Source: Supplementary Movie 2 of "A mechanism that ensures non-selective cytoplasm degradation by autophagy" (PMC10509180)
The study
The authors ask what the sorting nexin Atg24 and its partners Atg20 and Snx41 do in autophagy in Saccharomyces cerevisiae, by deleting or mutating them and following what is delivered to the vacuole for degradation.

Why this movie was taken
To look at a small cytoplasmic cargo in living cells. Cells express Pgk1–GFP, a GFP-tagged soluble cytoplasmic enzyme (phosphoglycerate kinase), shown in grey. All cells are pep4Δ: they lack vacuolar protease activity, so vesicles delivered to the vacuole by autophagy (autophagic bodies) are not broken down there. They were treated with rapamycin, which induces autophagy, for 24 h before filming. Left panel, labelled WT: cells with ATG24. Right panel, labelled atg24D: cells with ATG24 deleted (atg24Δ). Fluorescence time-lapse, 32.65 ms per frame, 100 frames, about 3.2 s in all. No vacuole marker is mentioned, and no scale bar or clock is visible in the frames supplied.

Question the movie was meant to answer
Where is the Pgk1–GFP signal within the cells, how does it behave over time, and is there any difference between the two genotypes?

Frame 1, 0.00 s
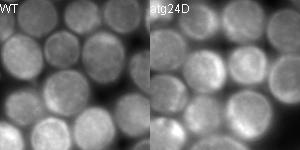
These yeast have spent 24 h with TORC1 inhibited by rapamycin, so autophagy should have been carrying cytoplasm into the vacuole for many hours. Normally an autophagosome encloses a portion of cytosol and its outer membrane fuses with the vacuole, releasing the inner vesicle as an autophagic body, which is quickly lysed and digested. Without Pep4, the vacuolar proteases are not activated, so these bodies persist and pile up. Pgk1–GFP, a soluble enzyme, marks both the remaining cytosol and any cytosol captured in bulk. The comparison asks whether this small cargo still reaches the vacuole without Atg24, a sorting nexin that binds PI3P and works with Atg20 or Snx41.

In both genotypes, many cells have a bright Pgk1–GFP rim or crescent around a broad, rounded, somewhat dimmer interior. The crescent is probably cytosol pushed aside by a greatly enlarged vacuole, though no marker confirms that boundary. The interior is far from dark and faintly mottled, as expected if it holds many Pgk1–GFP-filled bodies, but out-of-focus cytosol above and below must add to it. Crescents look more conspicuous in several atg24Δ cells, yet brightness varies widely within each strain, so this is not yet a genotype difference. Motion will be the better test: bodies free in vacuolar fluid should jiggle within fractions of a second.

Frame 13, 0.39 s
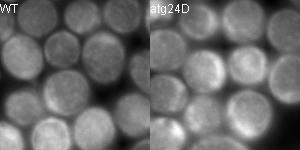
The two Pgk1–GFP compartments behave differently. The crescents keep their shape and place in both strains, as expected for cytosol held between the plasma membrane and a large, stable vacuole. Within the rounded interiors, bright grains shift position, clearly in the large WT cell with a crescent and equally in atg24Δ cells, with no net direction. Each grain is about a tenth of a cell wide, and its pattern outlasts several frames, decaying over roughly 0.1–0.3 s. Camera noise would not carry over from frame to frame and free Pgk1–GFP would diffuse too fast to form grains, so these are probably small bodies packed with the enzyme, jostling by Brownian motion.

In water, a body near 0.4 µm wide, the mean size of isolated autophagic bodies (PMC9700044), would move about its own width in each frame. These move several times more slowly, probably because the vacuolar fluid is crowded or viscous. The motion looks similar in the two genotypes, giving no sign that bulk delivery of this small cargo fails without Atg24.

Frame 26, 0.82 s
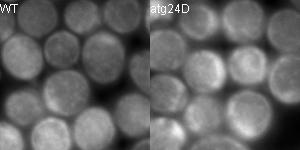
The system is essentially unchanged over this half second, which fits the timescales involved. An autophagosome takes minutes to form and fuse, so these cells are showing a stock built up over 24 h, not new deliveries. The Pgk1–GFP crescents hold their position in both genotypes. Inside the large WT cell, two bright grains stay recognisable for a quarter of a second or more while they jitter and their neighbours rearrange, and grains in several atg24Δ interiors can be followed for as long. Wandering without streaming or settling is what suspended autophagic bodies would do, and each lasts far too long to be camera noise.

That Pgk1–GFP stays in grains suggests that the bodies' membranes are still intact: released enzyme would spread evenly through the vacuolar fluid. This is expected in pep4Δ cells, where body lysis is known to be blocked. In other work, Pgk1 was found in purified vacuoles when body lysis was blocked, but not when autophagy was disabled as well (PMC9700044). The grainy interiors of atg24Δ cells resemble those of WT, so bulk cytosol is probably being delivered without Atg24, though how much cannot be judged by eye.

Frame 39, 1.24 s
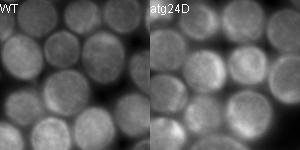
The system is in the same state: over these 0.4 s the Pgk1–GFP crescents keep their outlines in both genotypes, and so does the curved inner border in one bright atg24Δ cell, where a C-shaped band partly encloses a dimmer oval. A border that steady, beside grains that rearrange within 0.1–0.3 s, is more likely the edge of an organelle than a freely drifting autophagic body; without a marker, the oval could be a vacuole or the nucleus. Inside the crescent-bearing WT cell and its atg24Δ counterparts, the grains keep wandering without a common direction. Bodies stuck together or tethered to the vacuole membrane should hold a fixed pattern, so this favours mobile bodies in both strains.

The similar behaviour fits continued delivery of this small cargo without Atg24. Interior brightness cannot measure how much was delivered, because out-of-focus cytosol adds signal and GFP dims if exposed to acidic vacuolar fluid.

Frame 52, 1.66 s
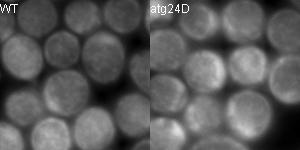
The system remains in its stored state, with no delivery or lysis visible. Pgk1–GFP crescents keep their place in WT and atg24Δ cells, while the interior grains go on wandering without a shared direction. In the large WT cell, the crescent's bright core stays against the cell edge, but one limb of the crescent begins to dim slightly relative to the rest of the cell. Mobile bodies moving away from the margin could do this, as could a slight thinning of the cytosol there.

The curved inner border in the bright atg24Δ cell is still present at 1.66 s, in the same place and about as distinct as at the start, remaining roughly 17% brighter than the dimmer oval beside it. That supports a structure more anchored than the grains, probably cytosol outlining an organelle. It says nothing by itself about delivery, and grain mobility still shows no clear genotype difference.

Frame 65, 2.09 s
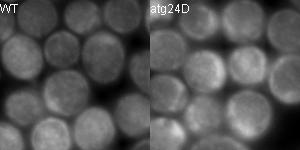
The vacuoles, if that is what the rounded interiors are, still appear to hold a fluid, unsettled stock of Pgk1–GFP cargo, and neither genotype shows a new delivery or a body breaking open. In the bright atg24Δ cell, the curved inner border does not flicker. It slowly changes form: one end of the band begins to stand out as a separate lump, while the cell outline and the rest of the arc stay put. This takes over half a second, much slower than the 0.1–0.3 s turnover of grains elsewhere. Cytosol or an organelle slowly shifting could do this, or a cluster of bodies too large or confined to move fast.

In the large WT cell, the cytosolic crescent keeps its bright core and place. One limb continues to dim slightly, while a bright grain lingers just inside the inward margin. Mobile contents next to anchored cytosol would explain both strains, so there is still no visible sign that losing Atg24 leaves this small cargo outside the vacuole or immobilises it.

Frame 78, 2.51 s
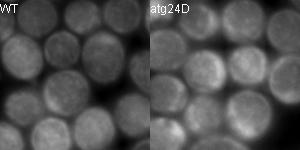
The stored Pgk1–GFP cargo shows no large redistribution over these 0.4 s. The crescents of probable cytosol stay anchored in WT and atg24Δ cells, although the slight dimming along one limb of the large WT cell's crescent has not reversed. Interior grains keep wandering in both strains. The arc in the bright atg24Δ cell persists, but its contrast has eased slightly and the lump at its end is now distinct, so this structure is slowly reshaping.

Several cells in both strains show little contrast between rim and interior, and motion separates them. Two evenly lit atg24Δ cells are full of wandering grains, as expected for a broad vacuole packed with bodies that carry Pgk1–GFP at about its cytosolic concentration. About five of eleven WT cells show hardly any grain motion; the focal plane probably passes through cytosol there, though tightly jammed bodies would also look still. Every atg24Δ cell shows some motion, which argues against failed delivery, but so few cells cannot make that a genotype difference. Without an autophagy-deficient strain, normal amounts cannot be established.

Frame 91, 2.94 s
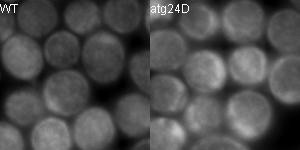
The Pgk1–GFP stock continues to be stirred without being redistributed, with no delivery or lysis visible in either genotype. In the large atg24Δ cell with a crescent, two bright patches of probable cytosol and the dimmer gap between them persist, while the grain in the adjoining interior keeps changing. The gap may be where an organelle excludes Pgk1–GFP or where the vacuole presses the cytosol thin. In its neighbour with a thin rim and darker interior, distinct specks wander for a few tenths of a second at a time, probably bodies crossing the focal plane.

The arc in the bright atg24Δ cell stays in place, with its end still partly set apart as a lump. It has neither dispersed nor moved with the grains, which fits an anchored boundary better than a chance line-up of free bodies. WT interiors that contain grains change in the same way, so mobility still gives no evidence that bulk delivery needs Atg24.

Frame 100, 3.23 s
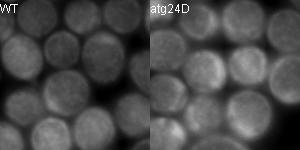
The system ends as it began: Pgk1–GFP stays partitioned between anchored, probable cytosol and a rounded interior with unsettled contents. In the large WT cell the crescent keeps its place to the last frame while the interior grains wander without a common direction. The crescents and rims of atg24Δ cells persist too, beside equally mobile grain. No delivery, fusion or lysis was visible during the 3.2 s.

The likeliest reading is that both strains hold stored autophagic bodies moving in vacuolar fluid, so autophagosomes carrying this small cargo can probably still close and fuse without Atg24. The motion is real, since single grains keep their identity over many frames, but motion alone does not prove that they lie inside the vacuole. A vacuole marker and an autophagy-deficient strain would settle location, and a processing assay would measure amount. In other work the Atg24 (Snx4)–Atg20 pair is needed for autophagy of larger cargo such as ribosomes and proteasomes (PMC7823608), which is untested here.

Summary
Rapamycin inhibits TORC1, so these cells should have been enclosing cytosol in autophagosomes and fusing them with the vacuole for 24 h. Without Pep4, the released autophagic bodies are expected to persist, and any that captured bulk cytosol should carry Pgk1–GFP. From 0.00 s, many WT and atg24Δ cells show a brighter Pgk1–GFP rim or crescent, probably cytosol, around a broad, dimmer but still fluorescent interior, probably an enlarged vacuole. To 3.23 s the crescents stay anchored, while grains about a tenth of a cell wide wander inside without a shared direction. Single grains can be followed for a quarter of a second to about a second, so they are objects and not camera noise, as expected of bodies in Brownian motion. They move several times more slowly than such bodies would in water, probably because the fluid is crowded or viscous. In one bright atg24Δ cell, an inner arc persists throughout and slowly reshapes, one end standing out as a lump from about 2 s. No delivery, fusion or lysis is visible, as expected when autophagosome formation takes minutes. Cells dim gradually, by about 30–40% in WT and 25–30% in atg24Δ, most simply through photobleaching, so the dimming is not evidence of Pgk1–GFP degradation.

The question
The movie answers partly. Pgk1–GFP lies in stable peripheral crescents and throughout the rounded interiors of both genotypes (0.00 and 3.23 s). Mobile grains are clear in four of eleven WT cells and eight of ten atg24Δ cells, and weaker in the other two atg24Δ cells and two WT cells; about five evenly lit WT cells show hardly any. Where grains move, their pattern turns over in roughly 0.2–0.3 s in WT and 0.1–0.3 s in atg24Δ, so the ranges overlap and I see no consistent genotype difference. In another movie of the study, the vacuoles of log-phase cells expressing Dps–GFP, with no rapamycin mentioned, are much darker than their cytosol and hold no trackable grains, which supports the view that grains come with autophagy, although the cargo differs. The likeliest reading is that mobile, Pgk1–GFP-containing bodies reach the vacuole without Atg24. Out-of-focus cytosol and the missing vacuole marker leave location unproven, and the amount delivered cannot be judged.

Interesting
First, moving grains are absent from several evenly lit WT cells but present in every atg24Δ cell, and crescents look more conspicuous in several atg24Δ cells. Focal plane, vacuole shape or tightly packed, jammed bodies could explain this. Confidence that it reflects genotype is low, because cells are few. Three-dimensional imaging with a vacuole-membrane marker, blind scoring and an atg1Δ control would test it, with Pgk1–GFP processing assayed in PEP4 cells to measure delivery.

Second, slower changes occur beside the fast grains: the arc in one atg24Δ cell reshapes over a second or more, and one limb of the large WT cell's crescent dims about 5% relative to the cell between about 0.9 and 2.2 s and stays dim. Slowly shifting cytosol or organelles are plausible, but confined clusters of bodies remain possible. Confidence in the changes is moderate, and in their cause low. Two-colour imaging of the vacuole membrane and Pgk1–GFP would separate these.

Third, Pgk1–GFP brightness differs greatly between neighbours in both strains. I am confident of the variation but not its cause: expression, cell age, vacuole volume or focus could contribute. Measuring total Pgk1–GFP and vacuole volume per cell, with a constitutive second reporter, would distinguish them.

